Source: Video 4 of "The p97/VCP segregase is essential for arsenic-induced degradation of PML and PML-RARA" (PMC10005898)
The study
The authors work with cultured human cells and ask whether p97/VCP, an ATPase that can pull ubiquitin-tagged proteins out of larger structures, has any part in how the PML protein responds to arsenic, a leukaemia drug that acts on PML. They use proteomics, blotting, inhibitors, siRNA and live imaging.

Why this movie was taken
It is the combined-treatment condition in a set of four (untreated, arsenic alone, CB-5083 alone, both). The cells are U2OS lacking endogenous PML (PML−/−) and re-expressing YFP-tagged PML isoform V, treated with 1 μM arsenic plus 5 μM CB-5083, an inhibitor of p97 ATPase activity. Green is YFP-PML, which marks PML nuclear bodies; there is no other marker of the nucleus or cell outline. Single panel, widefield, deconvolved, maximum projection of 5 z-planes 2 µm apart. One frame every 15 min for 6.75 h, 37°C, 5% CO2. Scale bar 5 µm; no clock is printed.

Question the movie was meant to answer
With both compounds present, do the number, size, shape or brightness of the YFP-PML bodies change over time, and if so, how?

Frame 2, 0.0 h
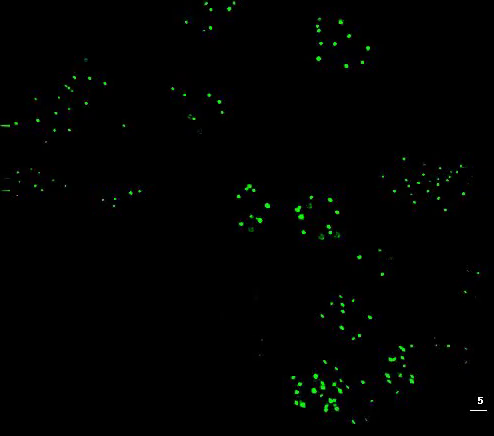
These U2OS cells hold their PML in nuclear bodies, condensates built as PML self-assembles through its N-terminal RBCC motif and is stabilised by SUMO-SIM contacts. YFP-PML V is the only PML here, and in other cells isoform V exchanges most slowly of all isoforms, as a structural scaffold would (PMC2854101). Also from other work, arsenic binds PML cysteines and drives its multimerisation and SUMOylation; the ubiquitin ligase RNF4 then recognises the SUMO chains and ubiquitylates PML for proteasomal degradation, and PML V is among the isoforms most readily degraded (PMC3889398). The experiment probes whether p97 must use ATP hydrolysis to pull modified PML out of the body before that degradation. If it must, CB-5083 should leave PML trapped in bodies despite arsenic; if not, bodies should still shrink or vanish.

At this point PML is well assembled. The bodies fall into clusters mostly 15-20 µm across, the widest about 26 µm, each probably one nucleus or two overlapping ones, holding from a few to more than twenty compact bodies around 1 µm wide. Cells vary in body size and brightness, probably through differing expression. Some bodies touch as doublets, and a few are dim and mottled, perhaps less dense or merely out of focus. No nucleoplasmic PML is visible, although deconvolution and display contrast could hide a dilute pool. One frame cannot show any drug response yet.

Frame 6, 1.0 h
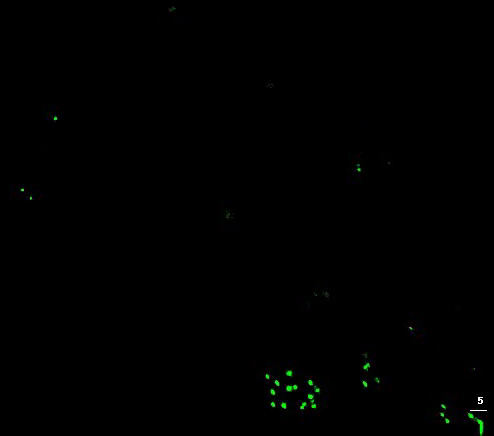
PML bodies drop out of view in almost every nucleus within the hour, but this reports focus rather than PML biology. Bodies vanish across the field, several turning dim and mottled first as defocused bodies do, and no diffuse nucleoplasmic YFP replaces them. Untreated cells filmed the same way also lose more than half of their visible bodies over this hour, and cells given arsenic alone or CB-5083 alone lose almost all, so neither drug is needed. In other work arsenic raises PML SUMOylation within an hour or two, while loss of PML V takes longer (PMC3889398), so degradation beginning in the first 15 min would also be too fast.

The bottom cluster shows the focal effect most clearly. It probably holds two overlapping nuclei: about fifteen large bright bodies persist from 0.3 h on, while the smaller, dimmer bodies among and beside them disappear in the first 15 min, as expected if that part lies at another depth. Its bodies and those of the nucleus beside it shift together by about 10 µm, which points to the stage as well as the focus. The persistent bodies show that PML is still assembled, but they are not evidence of drug resistance, and one hour is too early to judge extraction.

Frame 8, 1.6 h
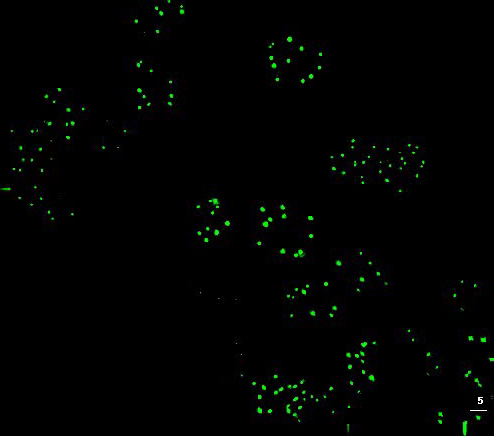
PML is still assembled in nuclear bodies throughout the population, so the earlier disappearance was not degradation. At 1.3 h most nuclei showed almost no YFP-PML; 15 min later a dozen or more clusters show several to more than twenty bright, compact bodies each, and the bottom cluster that had stayed visible is also back above twenty as its smaller bodies return. Resynthesis and reassembly would be gradual and would vary between cells, whereas this recovery is simultaneous and complete within one frame, so restored focus is the explanation. The cells given arsenic alone, CB-5083 alone or neither regain their bodies at the same point or one frame sooner, which rules out a drug effect, and the full recovery leaves little room for bleaching.

Body number and size now resemble the start, with a median body about 1 µm wide. A few larger bodies may have darker centres, like the PML shells known from other work (PMC3889398), though deconvolution can create that look. PML retention fits blocked p97-dependent extraction, but arsenic-driven loss normally takes hours, so it is not yet a test.

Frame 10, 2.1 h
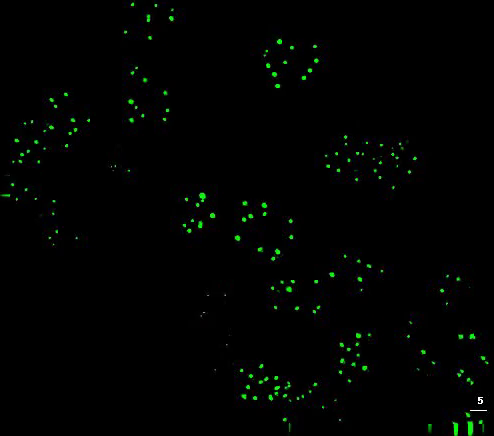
PML stays assembled, with no net loss detectable over this half hour. Individual bodies can be followed: the isolated upper nucleus keeps about twelve in nearly the same arrangement, and the large-bodied nuclei keep most of theirs. Their persistence suits a stable PML V scaffold, which in other work exchanges slowly, and is compatible with CB-5083 blocking extraction, but arsenic-driven loss may simply not have begun.

In one central nucleus, a large irregular body with small neighbours becomes rounder as one neighbour ceases to be separate, possibly by coalescence, though overlap in projection could look the same. Other bodies enlarge or shrink without a common trend, probably through focus. The dark centre noted at 1.6 h does not persist in the clearest example, weakening the shell reading.

Neighbouring nuclei move in different directions by up to several micrometres, so cell motility, not only stage drift, contributes and the cells appear viable.

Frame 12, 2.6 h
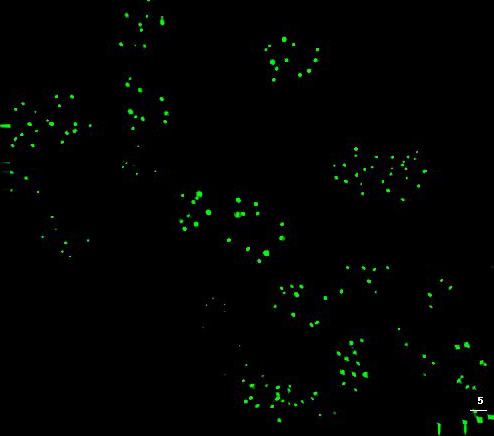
PML stays assembled: another half hour brings no consistent change in the number, size or brightness of bodies, now after about 2.6 h of recording. The isolated upper nucleus still holds its twelve bodies in nearly the same pattern, and the ring-like central nucleus keeps all eleven, so neither loses a countable body. Some individual bodies do fluctuate, such as a large one in the nucleus just below that ring, which shrinks and then partly recovers, as expected from focus rather than PML loss.

Within the ring, two bodies that were separate come into contact but remain a distinguishable doublet. This could be chance motion or tethering, and does not show fusion. PML V's stable scaffold probably resists quick merging.

Nuclei move up to about 4 µm, in differing directions, carrying their bodies with them, so cells remain motile. Blocked p97-dependent extraction would explain this retention, but so would slow arsenic-driven turnover, and the movie alone cannot yet separate them.

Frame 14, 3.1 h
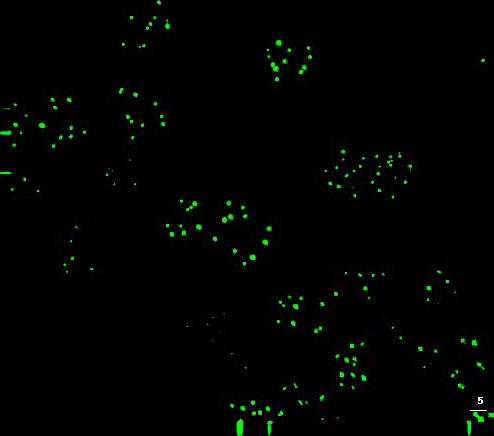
PML remains assembled through another half hour, about 3 h into the recording, and the well-contained nuclei still lose no countable bodies: the isolated upper one keeps twelve, the central ring eleven and the nucleus below it ten. Bodies thin out in the bottom cluster, but it is sliding out of the field, so this is not evidence of degradation.

The ring's touching pair reorients yet stays two bodies, which argues against ready, liquid-like fusion on contact. Toward the left, a small body beside a larger one is no longer separate, and the remaining body looks bigger. This could be coalescence, though overlap in projection cannot be excluded.

The isolated upper nucleus's bodies draw into a narrower pattern, from about 16 to 13 µm across, and some pack closer and look larger, so the area they cover grows by about a quarter. The nucleus probably deforms or tilts as its cell moves.

Retention is now informative. With arsenic alone, the area covered by YFP-PML bodies has fallen by about a quarter between 1.6 and 3.1 h; here it has risen slightly. One field per condition is limited, but p97 inhibition blocking PML extraction fits the difference.

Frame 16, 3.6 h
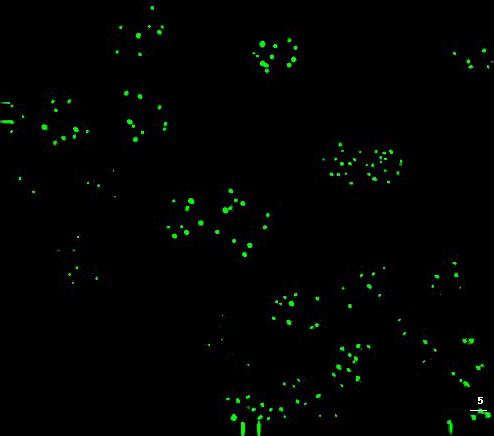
PML stays in bodies about 3.6 h into the recording, but in two nuclei it may be shifting into fewer, larger ones. In the nucleus nearest the top edge, two close pairs each resolve to a single body, taking the count from ten to eight, and one of the new bodies is clearly larger than either of its predecessors. In the nucleus left of the ring, a tight trio becomes two, one of them enlarged. Both changes appear in the last 15 min. Coalescence would lower number without losing PML, but rotation, overlap in projection or focus could look alike.

Merging is not general: the isolated upper nucleus keeps about twelve, the ring eleven and the nucleus below it ten, and the ring's touching pair remains two. The many-bodied nucleus right of the ring also keeps about twenty-five, although its pattern narrows from about 25 to 23 µm. The bottom cluster regains bodies as it moves back into view, supporting movement over degradation at 3.1 h.

Arsenic-driven assembly together with blocked p97 extraction could explain retention plus coalescence, but the movie alone cannot assign the cause.

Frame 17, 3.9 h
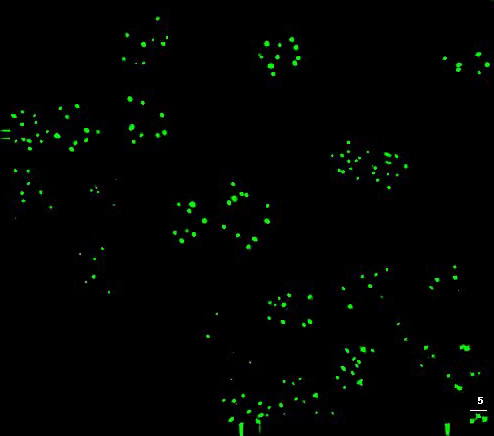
PML is still held in bodies nearly 4 h into the recording, with more signs that close neighbours may be combining. The isolated upper nucleus drops from about twelve countable bodies to ten as two close pairs each share one outline. In the nucleus between it and the left edge, a large body and its small companion become one bigger body (nine to eight). The many-bodied nucleus right of the ring, which had held about twenty-five bodies since 1.6 h, now resolves only about twenty-two, as close neighbours begin to share outlines. Losing only close neighbours while other bodies persist suits coalescence or overlap better than general degradation.

Merging remains unproven: the ring keeps eleven bodies and its long-lived touching pair, and the nucleus below it keeps ten. At the top edge, one body now resolves into two, taking the count from eight to nine, so part of the 3.6 h drop there was probably overlap or focus.

The extra bodies at the left edge arrive as nuclei move into the field, not through new assembly. Retention still fits blocked p97-dependent extraction, without establishing it.

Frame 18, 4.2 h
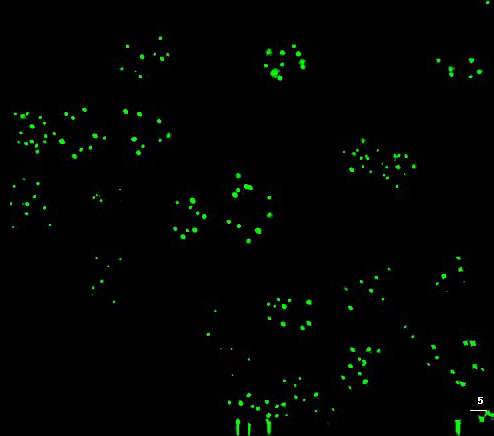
PML remains assembled, and some nuclei now show fewer separate bodies without losing YFP. The many-bodied nucleus right of the ring goes from about twenty-two to twenty, and its pattern has narrowed from 23 to 21 µm since 3.6 h, so crowding probably brings its bodies together.

In the ring, two upper bodies that had drawn together over the past hour now share one elongated outline (eleven to ten). They are neighbours of the pair in contact since 2.6 h, which still resolves as two. The elongated outline may be early coalescence, with the stable PML V scaffold slow to round up, or simply tighter contact. The isolated upper nucleus has another close pair in one elongated outline (ten to nine). Its large lower body also swells with no neighbour clearly lost to it, so recruitment is possible but focus may contribute.

Other nuclei warn against reading every such change as fusion. Left of the ring, a third body separates again (eight to nine), so the trio's change at 3.6 h was probably overlap, at least in part. The nucleus below the ring keeps ten.

Retention remains compatible with blocked p97-dependent extraction, while coalescence is suggestive, not established.

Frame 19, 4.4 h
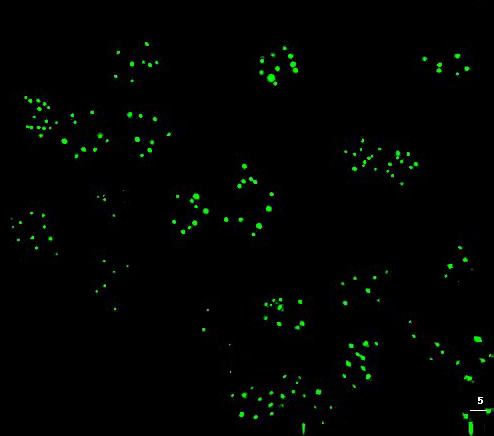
PML remains in bodies, and this interval separates some of the pairs that shared outlines at 4.2 h. The ring's elongated body is two bodies again, returning that nucleus to eleven, and the elongated one in the isolated upper nucleus also resolves into two (nine to ten). These pairs had probably not fused: contact or overlap in projection is enough. The ring's other pair, touching since 2.6 h, also still resolves as two. Stable PML V scaffolds probably resist mixing even when nuclear movement presses them together.

The upper nucleus still has two fewer bodies than its long-held twelve, and its largest body is now smooth and round, so slow fusion remains possible there. A close pair near the lower right edge now shares one outline, but that needs to persist before it counts as fusion.

Despite these reversals, bodies across the field have been growing: their median projected area is about a quarter above its 1.6 h value, and very large bodies (over 3 µm²) have risen from two to eight. The many-bodied nucleus is down to about eighteen. Left of the ring, nine bodies persist, and the left-edge nuclei move several micrometres with their bodies. PML retention continues, still compatible with blocked p97-dependent extraction.

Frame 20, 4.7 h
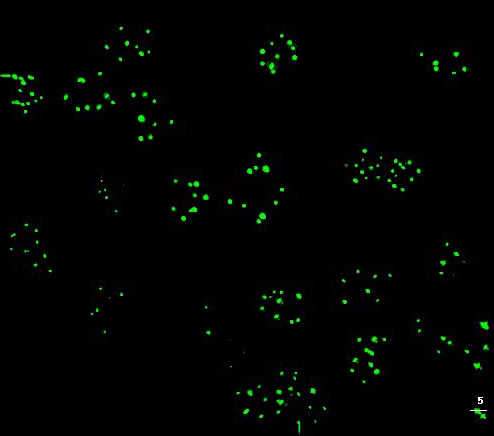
PML stays in bodies at 4.7 h, and the cells' own motility dominates this interval. The two nuclei nearest the upper left edge travel about 9-12 µm, carrying their bodies with them, while the one below them moves about 5 µm the other way. Several nuclei in the middle share a shift of about 4 µm, which may be partly the stage.

Close neighbours again come together. In the ring, the upper group of four resolves into three as the two bodies that briefly shared an outline at 4.2 h do so again, now larger than any before (eleven to ten). Left of it, a small body now joins a larger one as a lobe, and in the fast-moving upper-left nucleus two bodies form a two-lobed doublet. These shapes show contact, perhaps pressed by nuclear deformation, while only the ring's large body looks like possible coalescence. Because this same pair separated before, it must persist to count.

Size alone misleads: one body in the nucleus upper left of the ring enlarges with no neighbour lost. The isolated upper nucleus keeps ten, but its large round body is now smaller and irregular, weakening the slow-fusion reading at 4.4 h. PML retention therefore continues, compatible with blocked p97-dependent extraction.

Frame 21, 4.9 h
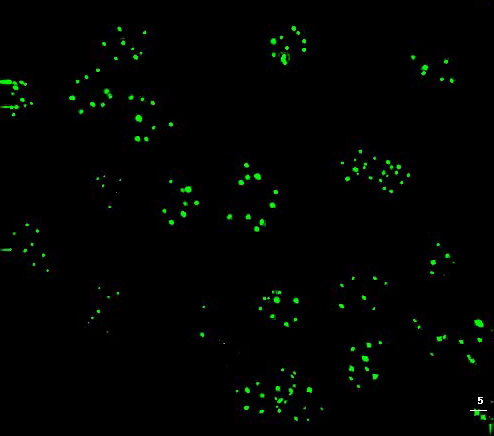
PML remains assembled with no net loss at 4.9 h, and the close pairs behave in two ways. Left of the ring, the lobed body becomes a single compact oval, which suits slow coalescence of two touching bodies. The ring's enlarged upper body also stays undivided, though slightly elongated, and that nucleus keeps ten. These are now the better fusion candidates, but both are only one frame old and earlier pairs have separated after that long.

Other pairs come apart: the doublet in the nucleus nearer the left edge is two bodies again (eight to nine), and a close pair in the nucleus below the ring moves apart. Those were contacts, probably made and broken as nuclei deform.

The isolated upper nucleus travels about 4 µm and goes from ten to nine as its large irregular body joins its neighbour in one elongated outline. The faint rim around it is probably defocus, not a PML shell. Retention still fits blocked p97-dependent extraction.

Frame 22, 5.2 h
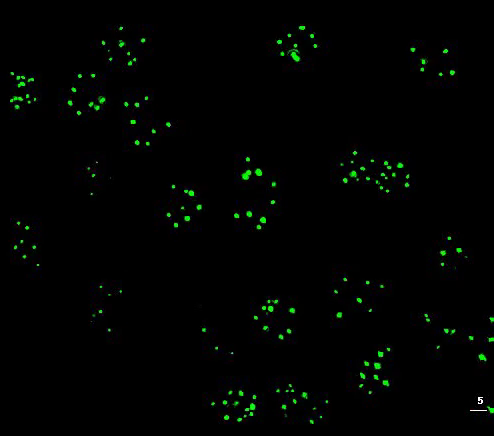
PML is still held in bodies at 5.2 h, and nuclear movement accounts for most of the change. The crowded cluster at the bottom separates into two, about a dozen bodies in each, with no evident loss. Two overlapping neighbours have most likely moved apart, one with larger bodies and one with smaller; mitosis is unlikely, as the bodies stay numerous and dispersed. Lower right, two well-contained nuclei keep nine and seven bodies.

The ring keeps ten, and its enlarged upper body remains single for a third frame, as does the oval left of the ring for a second. These remain the best fusion candidates. Elsewhere pairing is reversible: the doublet nearer the left edge, apart at 4.9 h, shares one outline again. The isolated upper nucleus goes from nine to eight as another close pair joins.

A large body between those two nuclei shrinks sharply while all eight remain, probably through focus. With arsenic alone, visible bodies have fallen by about a third since 1.6 h; here their number is almost unchanged and the median body is about 40% larger. That contrast fits blocked p97-dependent extraction.

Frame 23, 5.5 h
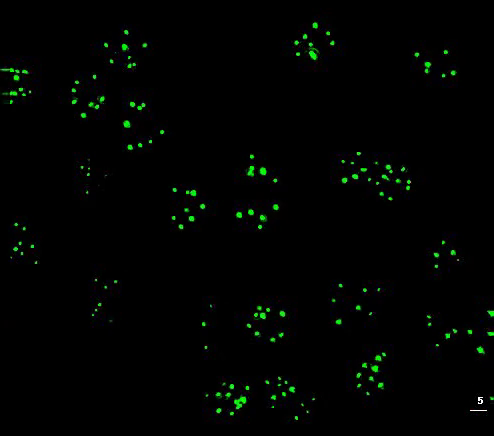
PML remains assembled with no detectable net loss, as most nuclei carry their bodies through another 2-4 µm of movement. The nucleus below the ring keeps nine in the same pattern, and the two lower-right nuclei keep nine and seven. A large body in the nucleus between the isolated upper one and the left edge, which had shrunk at 5.2 h, swells back with all eight still present. This reversal supports focus over loss of PML.

Pairing continues. In the isolated upper nucleus, which keeps eight, the large elongated body is now a more compact oval, as slow fusion would produce. The ring's enlarged upper body is single for a fourth frame, strengthening that candidate, while the pair beside it now shares one irregular outline (ten to nine). In the left bottom nucleus several neighbours crowd into a lobed clump. Both could be contact or overlap.

Continued retention fits blocked p97-dependent extraction, without proving it. The streaks at the left edge are an image-border artefact, not PML filaments.

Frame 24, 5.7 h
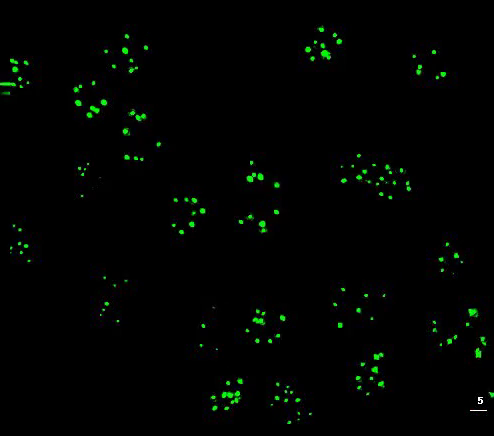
PML remains assembled, and several apparent mergers reverse, so bodies that touch mostly keep their identity. In the ring, the irregular outline resolves into a large and a small body (nine to ten). The clump in the left bottom nucleus opens into separate bodies, and the close pair left of the ring moves apart, with eight bodies kept there. All were probably contact or overlap, as expected of a stable PML V scaffold that resists mixing. The isolated upper nucleus keeps eight, but its compact oval is lobed again, weakening the slow-fusion reading at 5.5 h. Only the ring's enlarged upper body, single for a fifth frame, remains a good candidate.

In the nucleus between that one and the left edge, the large body shrinks again with all eight present, another focus-like fluctuation, while its lower three draw closer, probably as the nucleus deforms. Bodies appearing at the right edge are carried in by a moving nucleus. Retention still fits blocked p97-dependent extraction, without proving it.

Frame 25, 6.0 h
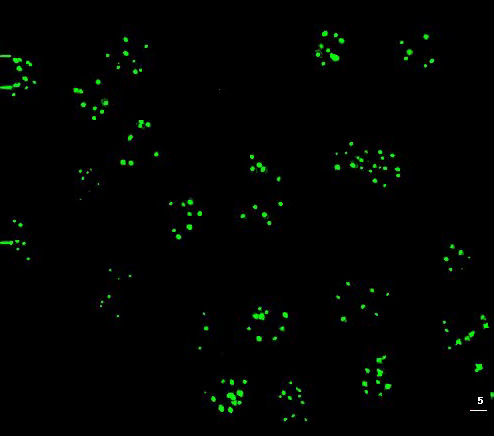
PML remains assembled at 6.0 h. The many-bodied nucleus right of the ring moves about 4 µm yet keeps nearly its whole pattern over this interval, even its smallest bodies, about nineteen in all. Over the longer term it has changed: it held about twenty-five smaller bodies until 3.6 h, and its typical body now covers about twice the area it did at 1.6 h, while their combined area has risen. That is consolidation or crowding, not loss of PML. The ring keeps ten, the isolated upper nucleus eight and the nucleus below the ring nine.

Contacts keep changing partners. The ring's lower doublet moves apart, while in the nucleus nearer the left edge one pair separates as another shares an outline. In the nucleus upper left of the ring, a row of three becomes two, one larger than either small predecessor, which could be coalescence or overlap. The ring's upper three bodies rearrange without changing number, so its fusion candidate has not visibly split but can no longer be followed confidently.

Nuclear deformation and rotation probably drive these contacts. Retention still fits blocked p97-dependent extraction.

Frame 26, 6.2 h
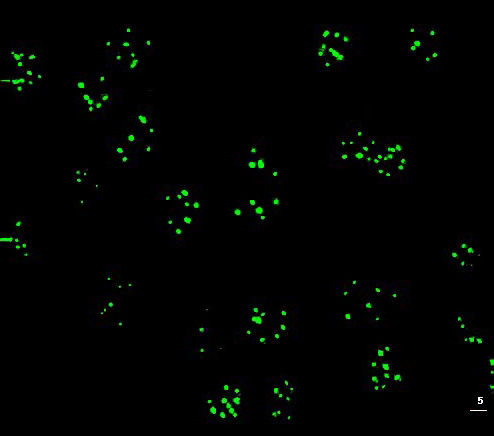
PML is still held in bodies at 6.2 h, and the clearest nuclei show no loss: left of the ring eight remain, and the two lower-right nuclei keep nine and seven while moving 2-3 µm. Bodies vanish from the nucleus at the right edge, but it shifts about 4-5 µm outward, so departure from the field explains most of this.

Close neighbours again change grouping. In the nucleus below the ring, two touching bodies share one large outline (nine to eight). The ring's upper group of four resolves into three, two of them large, and the doublet nearer the left edge becomes one compact body (eight to seven). These are possible coalescences, but earlier ones reversed. The isolated upper nucleus shows why: its large body opens into a chain of distinct lobes, so it was probably packed neighbours, not a fused body.

Nuclear deformation probably drives much of this regrouping. Retention still fits blocked p97-dependent extraction, without proving it.

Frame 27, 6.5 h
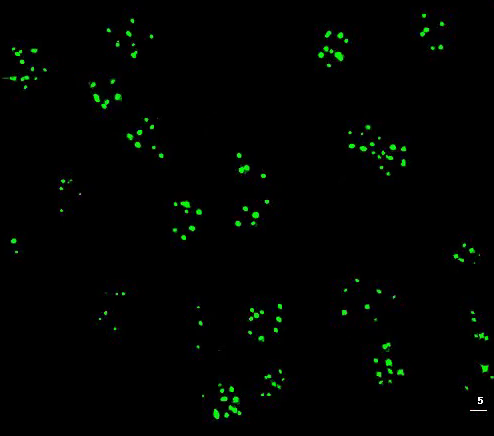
PML remains assembled at 6.5 h, and its bodies keep exchanging contacts without convincing loss. In the nucleus below the ring, the large outline seen at 6.2 h resolves into separate bodies (eight to nine), so that possible coalescence was contact or overlap. The nucleus upper left of the ring reorganises, and its lobed body is probably two of the seven now separate.

Other neighbours draw together: left of the ring a pair shares one lobed outline (eight to seven), another pair elongates nearer the left edge (seven to six), and the many-bodied nucleus drops from about eighteen to sixteen as close neighbours group. The isolated upper nucleus's chain compacts again, and the ring keeps nine, its two large bodies now touching. Nuclear deformation, rotation and focus probably account for most of this.

Bodies disappear from the lower left-edge nucleus as it shifts outward, while others enter at the right edge. With arsenic alone, visible bodies have fallen by nearly half since 1.6 h; here they are modestly fewer but larger, and together cover about half as much area again. That is what blocked p97-dependent extraction predicts, though with one field per condition.

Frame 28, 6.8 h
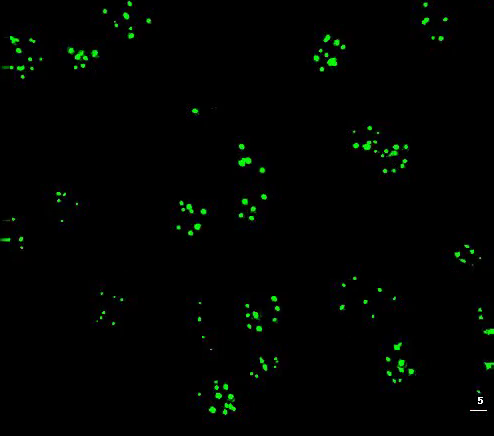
PML remains assembled in most nuclei at the end of the recording, but one nucleus leaves view abruptly. Of the two left-side neighbours, only one seven-body cluster remains, most likely the nearer-left nucleus, having travelled about 13 µm. The seven-body nucleus upper left of the ring is gone, and a single bright body with faint specks appears roughly 18 µm away. That cell probably moved, rounded up or left focus. Mitotic clustering of PML is conceivable, but all-at-once loss in one cell is poor evidence for degradation while neighbours keep theirs.

Elsewhere the ring keeps about nine, the isolated upper nucleus eight and the sparse lower-right nucleus seven. Left of the ring the lobed pair separates again (seven to eight), while below the ring close neighbours group (nine to eight).

Since 1.6 h, PML bodies have become fewer and larger: their median projected area has risen from about 0.9 to 1.5 µm², those over 3 µm² from two to twenty, and their combined area by nearly half, although single mergers are rarely provable. With arsenic alone, number and combined area both fall by nearly half. Growth is weaker but present in untreated cells, so not all of it is a drug effect. Retention despite arsenic fits p97-dependent extraction being blocked.

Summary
PML self-assembles into nuclear bodies. In other work, arsenic promotes its SUMOylation, RNF4 ubiquitylates it and proteasomes degrade it; blocking p97 tests whether PML must first be extracted. At 0.0 h these nuclei hold from a few to more than twenty compact YFP-PML V bodies. Most drop from view around 1.0-1.3 h and return by 1.6 h; untreated and singly treated cells dip at the same time, so this was focus, not degradation.

From 1.6 h PML is retained, and its bodies slowly become fewer and larger. Counts hold to about 3.6 h. Close neighbours then repeatedly share outlines, and many separate again (4.4, 5.7 and 6.5 h), so single mergers are hard to prove. The many-bodied nucleus right of the ring shows the trend best: about twenty-five small bodies until 3.6 h become sixteen larger ones by 6.5 h, while their combined area grows. The isolated upper nucleus goes from twelve to eight and the ring from eleven to about nine. One body cluster is lost from view at the end, for unknown reasons.

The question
Yes. From 1.6 to 6.8 h, visible bodies fall from about 150 to 115, partly through nuclei leaving view. Median projected area rises from about 0.9 to 1.5 µm², bodies over 3 µm² increase from two to twenty, and combined area rises by nearly half, with no general dimming. Shapes become more often lobed or grouped. The sparse lower-right nucleus keeps seven bodies and changes little, so the shift is not universal.

The companion movies help assign the cause. Over the same period, arsenic alone roughly halves both number (94 to 51) and combined area, without enlarging bodies. CB-5083 alone retains PML and also develops larger bodies. Untreated bodies grow modestly (median 0.6 to 0.8 µm²), with a similar relative rise in combined area, so part of the growth is not drug-specific. CB-5083 therefore appears to prevent arsenic-driven loss, as expected if p97 extracts PML. These are single fields, the measures depend on a brightness threshold and projection, and the movies do not show extraction itself.

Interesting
1. PML bodies can touch for long periods without merging: one ring pair, in contact from 2.6 h, still resolves as two at 4.9 h. A neighbouring pair shares an outline at 4.2 h, separates at 4.4 h, then stays single from 4.7 to 5.7 h with roughly the YFP of both, the best fusion candidate. A gel-like PML V scaffold or chromatin tethering could slow fusion. Moderately sure; test with fast, fine-z imaging, FRAP and other isoforms.

2. The territory occupied by bodies contracts in several nuclei whose counts fall: the upper one from about 16 to 9 µm, the many-bodied one from 27 to 18 µm. The sparse nucleus keeps both its width and its seven bodies, but the ring loses bodies without contracting. Crowding may promote grouping, and rounding or tilting nuclei may hide bodies in projection. Contraction is clear, its cause uncertain; test with a lamin or DNA marker, a viability dye and each compound alone.

3. With CB-5083 alone, bodies over 3 µm² increase from one to ten, against none to one in untreated cells. p97 may also limit PML body size without arsenic, or p97 inhibition may act indirectly through proteotoxic stress. A guess from one field each; test with many fields, p97 knockdown and calibrated YFP per nucleus.

